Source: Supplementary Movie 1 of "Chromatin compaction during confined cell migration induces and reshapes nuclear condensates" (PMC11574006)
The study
The authors let cultured human breast cancer cells (MDA-MB-231) migrate through a PDMS microfluidic device along a serum gradient, film the nuclei live, and ask how mechanical deformation of the nucleus affects chromatin and the membrane-less bodies (condensates) embedded in it. The channels are 5 µm tall; circular pillars leave either 2 µm gaps (confined) or 15 µm gaps (control).

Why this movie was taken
It is part of the basic description of nucleoli, a native nuclear condensate, in cells migrating under confinement. Cells stably express H2B-mGFP (green, marks chromatin) and NPM1-mCherry (magenta, marks nucleoli); no drug treatment is mentioned. Single panel; the grey transmitted-light image shows the curved outlines of two pillars with a narrow gap between them. A clock is printed from 0 to 54 min; 19 frames, so about 3 min apart. Scale bar 5 µm.

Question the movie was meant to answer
What happens to the shape, number and position of nucleoli, and to the surrounding chromatin, while a cell migrates in the confined region?

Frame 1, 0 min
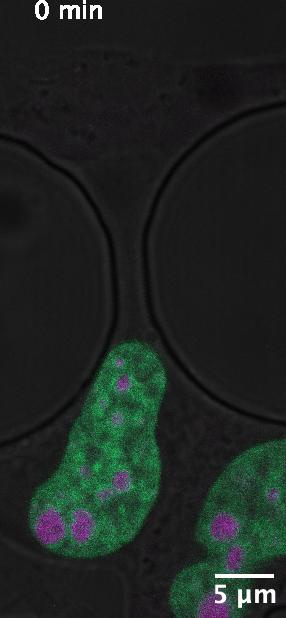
The nucleus is the largest and stiffest organelle this breast cancer cell must carry through a gap of about 2 µm. Its lamina and chromatin resist deformation, while actomyosin pulling from the front or squeezing from behind normally supplies the force. Inside, nucleoli assemble around ribosomal DNA as liquid-like condensates where ribosomes are made. NPM1 marks their outer granular component, and H2B marks the chromatin mesh that surrounds and tethers them. The experiment asks whether squeezing this mesh also moves, deforms, fuses or splits the condensates within it.

The main nucleus sits at the mouth of the gap and is already deformed, about 19 µm long with a narrower, rounded end between the pillars and a broad end behind. It is probably about to enter, though one frame cannot show direction. Its two largest nucleoli, one nearly round and one oval, lie side by side in the broad end with only a thin chromatin seam between them; each is about as wide as the gap, so passage should test them most. A mid-sized nucleolus lies just ahead of them, and smaller NPM1 bodies are scattered toward the narrow end. Chromatin is uneven, with dense patches and H2B-poor spaces, not all of which hold NPM1. The neighbouring nucleus appears pinched into two lobes, with a nucleolus at the waist, although two overlapping nuclei could look similar.

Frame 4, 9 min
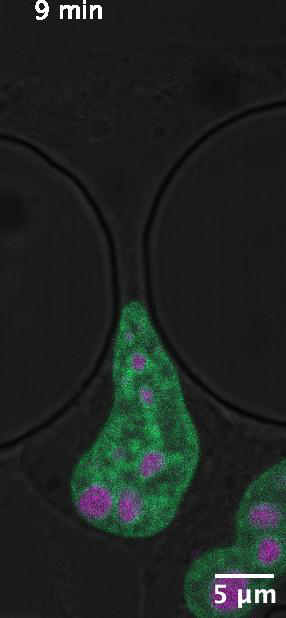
The cell is now driving its nucleus into the gap, which confirms the direction suspected earlier. The leading end advances about 3.5 µm in 9 min, fastest between 3 and 6 min, and reshapes from a blunt dome into a cone between the pillars. The rear follows by only about 2 µm while swinging into line with the gap, so the nucleus lengthens slightly. Pulling from the front or pushing from behind could each do this; actomyosin is not labelled.

In the rear half, just ahead of the two largest nucleoli, the mid-sized nucleolus and its small NPM1 neighbour join into a lopsided pair at 3 min and form one body by 6 min, still oblong at 9 min. The product is about as large in area as the two together, as liquid-like coalescence would give, perhaps helped by chromatin shifting around them, although a focus change could mimic part of it. The two largest nucleoli stay separate in the broad rear, not yet squeezed. The leading nucleoli move forward in unchanged order, as expected if chromatin carries them, and dense chromatin forms a streak along the nucleus's long axis.

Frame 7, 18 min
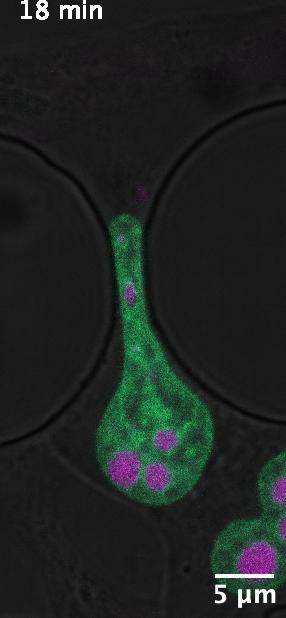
The nucleus is now threading the gap: a thin chromatin-filled neck feeds through while most of its volume waits behind. The tip advances about 7 µm, more than half of it between 15 and 18 min, but the rear only about 3 µm, so the nucleus stretches to roughly 25 µm. The slightly wider tip at 18 min suggests pressure eases past the narrowest point.

Nucleoli respond according to position. The leading one, nearly round before, is about twice as long as wide inside the neck, probably squeezed and sheared with its chromatin. The three large rear nucleoli stay separate and compact; the third, the product of the earlier coalescence, rounds up to about 2 µm by 15 to 18 min and lies closer to the others. The second leading nucleolus fades, more likely leaving focus than dissolving. H2B is only slightly smoother in the neck and no brighter than in the rear, so the chromatin is being reshaped there without clear compaction yet.

A faint NPM1-channel patch without H2B appears just ahead of the tip at 12 min and moves on through the gap in front of it, drawn into a streak at 15 min. Leakage from the nucleus is possible, but a cytoplasmic vesicle or aggregate could look the same.

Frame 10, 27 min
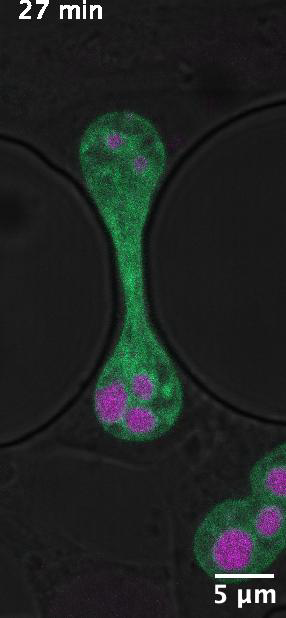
The nucleus is now moving its contents through the gap into a growing front lobe. The tip advances almost 9 µm in 9 min and widens from a narrow finger to a lobe about 7.5 µm across, while the rear lobe shrinks from about 10 µm to the same width. The rear now follows faster (about 5 µm), but the nucleus still stretches to about 28 µm.

The leading nucleolus, elongated in the neck at 18 min, is compact by 21 min. A second is elongated in the neck at 24 min and rounder in the front lobe at 27 min. Such quick recovery fits surface tension plus relaxing chromatin. The second one is probably the nucleolus that faded, since a dim body in the right place leads up to it at 21 min; its return supports loss of focus over dissolution.

The shrinking rear lobe crowds its three nucleoli. The two largest, always the closest pair, are pressed into contact by 27 min: the thin H2B-rich seam between them is lost and NPM1 signal bridges it, so they may be starting to fuse. The third keeps a clear chromatin layer around it. The largest turns angular, then elongates, so deformation begins before the neck. H2B becomes smoother and about a quarter brighter in the neck than in the rear lobe, suggesting compaction, while the front lobe is dimmer and its H2B-poor spaces reappear.

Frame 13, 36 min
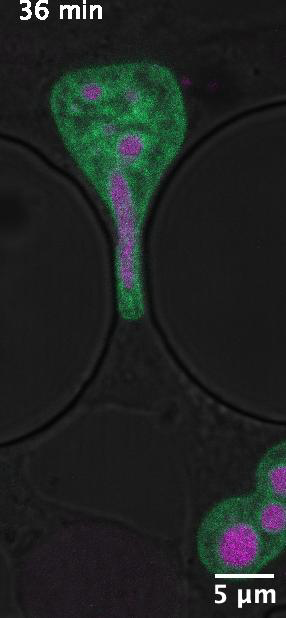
The nucleus now clears the bottleneck, and its two largest nucleoli fuse under the squeeze. The rear advances about 10 µm, more than half of it between 33 and 36 min, while the tip gains only about 4.5 µm. The nucleus therefore shortens to about 22 µm, as if stored elastic tension or rear contraction released the tail once the bulk had passed.

The two touching nucleoli become one lobed body by 30 min with continuous NPM1 across the join. The body's area at 33 min (about 13 µm²) is close to the two together, which argues against one merely sliding over the other. By 33 min it sends a thin tongue into the neck, and by 36 min it is a rod about 10 µm long, evenly bright and tapering toward the tail, flowing like a viscous liquid. The third nucleolus keeps ahead of it and stays separate: it narrows toward the neck at 30 min, very probably is the streak about 4 µm long in the neck at 33 min, and is again a round body in the front lobe at 36 min, so it recovers from strong stretching within 3 min. A small body that sat ahead of these three probably precedes them, slightly elongated at the neck's exit at 30 min and round in the front lobe at 33 min.

In the front lobe, now nearly 12 µm wide, H2B-poor spaces enlarge, consistent with chromatin decompressing.

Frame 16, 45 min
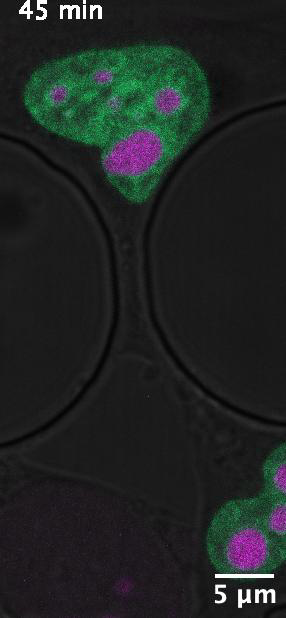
The nucleus has escaped the gap and is relaxing beyond it. The tail snaps forward almost 7 µm between 36 and 39 min, the same pace as in the 3 min before, then only about 3 µm in the next 6 min, while the front gains under 2 µm. Release of stored elastic tension would give this fast-then-slow recoil, which is also described for fibrosarcoma nuclei leaving pores (PMC6627020), though rear contraction could add to it. The nucleus shortens to about 14 µm along the gap axis and broadens to about 16 µm, bulging to one side with a notch near one pillar, so its shape has not fully recovered.

The rod-like nucleolus collapses into one compact body by 39 min, supporting fusion. In HeLa cells, surface tension takes hours to round a coalesced nucleolus (PMC6879204), so a collapse within 3 min was probably driven mainly by the recoiling nucleus around it. The body then does not round further: it tilts and lengthens slightly, from about 5 by 3.7 µm to 5.4 by 3.5 µm at 45 min, perhaps because surrounding chromatin or the nearby nuclear edge shapes it. The third nucleolus moves away and stays separate. The smaller bodies persist; one fades and returns, probably through focus. H2B-poor spaces reappear in the former tail, consistent with local chromatin decompression.

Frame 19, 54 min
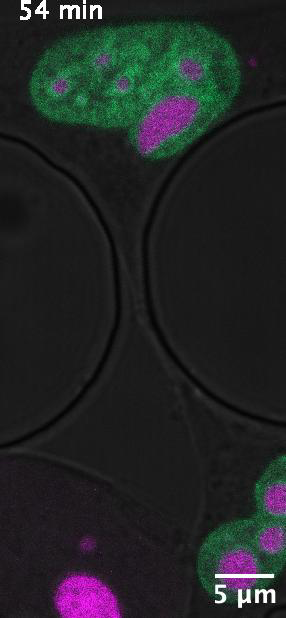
The cell is now carrying its freed nucleus away from the gap. The tail advances almost 4 µm and the front about 2 µm, while the nucleus shifts sideways along one pillar and becomes an elongated oval, about 12 by 18 µm. The tail keeps a steady pace or slightly speeds up, which points to ongoing force from the cell more than to fading elastic recoil. The nucleus also spreads, its outline enlarging by about a tenth to roughly 153 µm²; flattening, swelling or a tilt could each do this.

The fused nucleolus does not round up; it keeps stretching, from about 5.4 to 6.5 µm, at nearly constant width, with a flattened side parallel to the nuclear edge and a pointed end near the notch. Surface tension alone would do the opposite, so chromatin or envelope attachment, or the narrow tail lobe it fills, probably shapes it as the tail is absorbed. Its area grows about as much as the nucleus's, so flattening or rotation may contribute. It shows no sign of splitting, so the fusion outlasts the squeeze. The third nucleolus becomes dimmer and slightly oval, and the three smaller ones persist separately within patchy chromatin.

Behind the gap, another cell's NPM1-positive nucleus without detectable H2B moves forward, bringing a large, very bright nucleolus into view.

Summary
A migrating cancer cell forces its nucleus through a narrow gap, and the deforming chromatin carries the embedded nucleoli with it. Between 0 and 9 min the leading end sharpens into a cone. By 18 min a chromatin-filled neck threads the gap, and by 27 min the nucleus is a dumbbell about 28 µm long. The rear clears mainly at 33 to 39 min, then slows, consistent with stored elastic tension plus cell force, although actomyosin was not labelled. By 54 min the nucleus is a compact oval beyond the pillars, and it has spread: its outline, about 131 µm² at 39 min, reaches 153 µm².

Nucleoli behave as soft, viscous bodies. A mid-sized and a small one appear to coalesce at 3 to 6 min. Leading ones lengthen in the neck and become compact in the front lobe. The two largest are pressed into contact by 27 min, form one body by 30 min, flow through as a rod at 36 min, and are one compact body by 39 min. Chromatin smooths and brightens in the neck at 21 to 27 min, then regains its H2B-poor spaces.

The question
The movie answers this partly. Shape: nucleoli elongate in the neck (18, 24, 33 and 36 min) and the smaller ones recover within about 3 min, but the fused one is still elongated at 54 min. Number: two apparent fusions (3 to 6 and 27 to 30 min) leave fewer bodies, and no split is evident; the second fusion is well supported because area is roughly conserved and the product stays single from 39 to 54 min. Position: nucleoli broadly keep their front-to-rear order, while rear ones crowd together at 27 min. Chromatin: H2B is about a quarter brighter in the neck than in the rear lobe at 27 min, suggesting local compaction, and dimmer in the front lobe, suggesting decompression. One cell, apparently one focal plane, and no 15 µm control cannot establish volume, frequency or confinement as the cause.

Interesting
First, the fused nucleolus collapses from a rod of about 10 µm in 3 min, then lengthens again, from about 5 µm at 39 min to 6.5 µm at 54 min. In HeLa cells surface tension takes hours to round a fused nucleolus (PMC6879204), so the collapse was probably driven by the recoiling nucleus, and chromatin, envelope attachment or the narrow tail lobe may then stretch it. In HeLa cells, loss of perinucleolar chromatin rounds nucleoli (PMC13144362). I am confident of the shape in this plane, less so of the cause: its area grows with the nucleus, so flattening may contribute. Three-dimensional imaging with a lamina marker, and loosening chromatin or lamina contacts, would test this.

Second, fusion is selective: the two largest nucleoli join, while the third, crowded beside them, does not. Starting distance may explain this. The two were separated by only a thin seam from the start, whereas the third kept a thicker chromatin layer and entered the neck first. The neighbouring nucleus, which does not enter this gap, also keeps close nucleoli separate. Squeezing may thin some chromatin barriers but not others; in a simulation the chromatin network hinders nucleolar coalescence (PMC8613291). This is tentative from single cases; label rDNA and perinucleolar chromatin, and compare fusion rates in 2 and 15 µm gaps.

Third, faint NPM1-channel material lies outside the nucleus. It appears just ahead of the tip at 12 min, leads it through the gap until 21 min, and small spots lie beside the front lobe in several later frames to 54 min, possibly the same material. It stays in spots rather than spreading, which slightly favours a vesicle such as a lysosome over freely leaked NPM1, but I cannot distinguish them. An NLS rupture reporter, a lysosome marker and NPM1 immunostaining would.

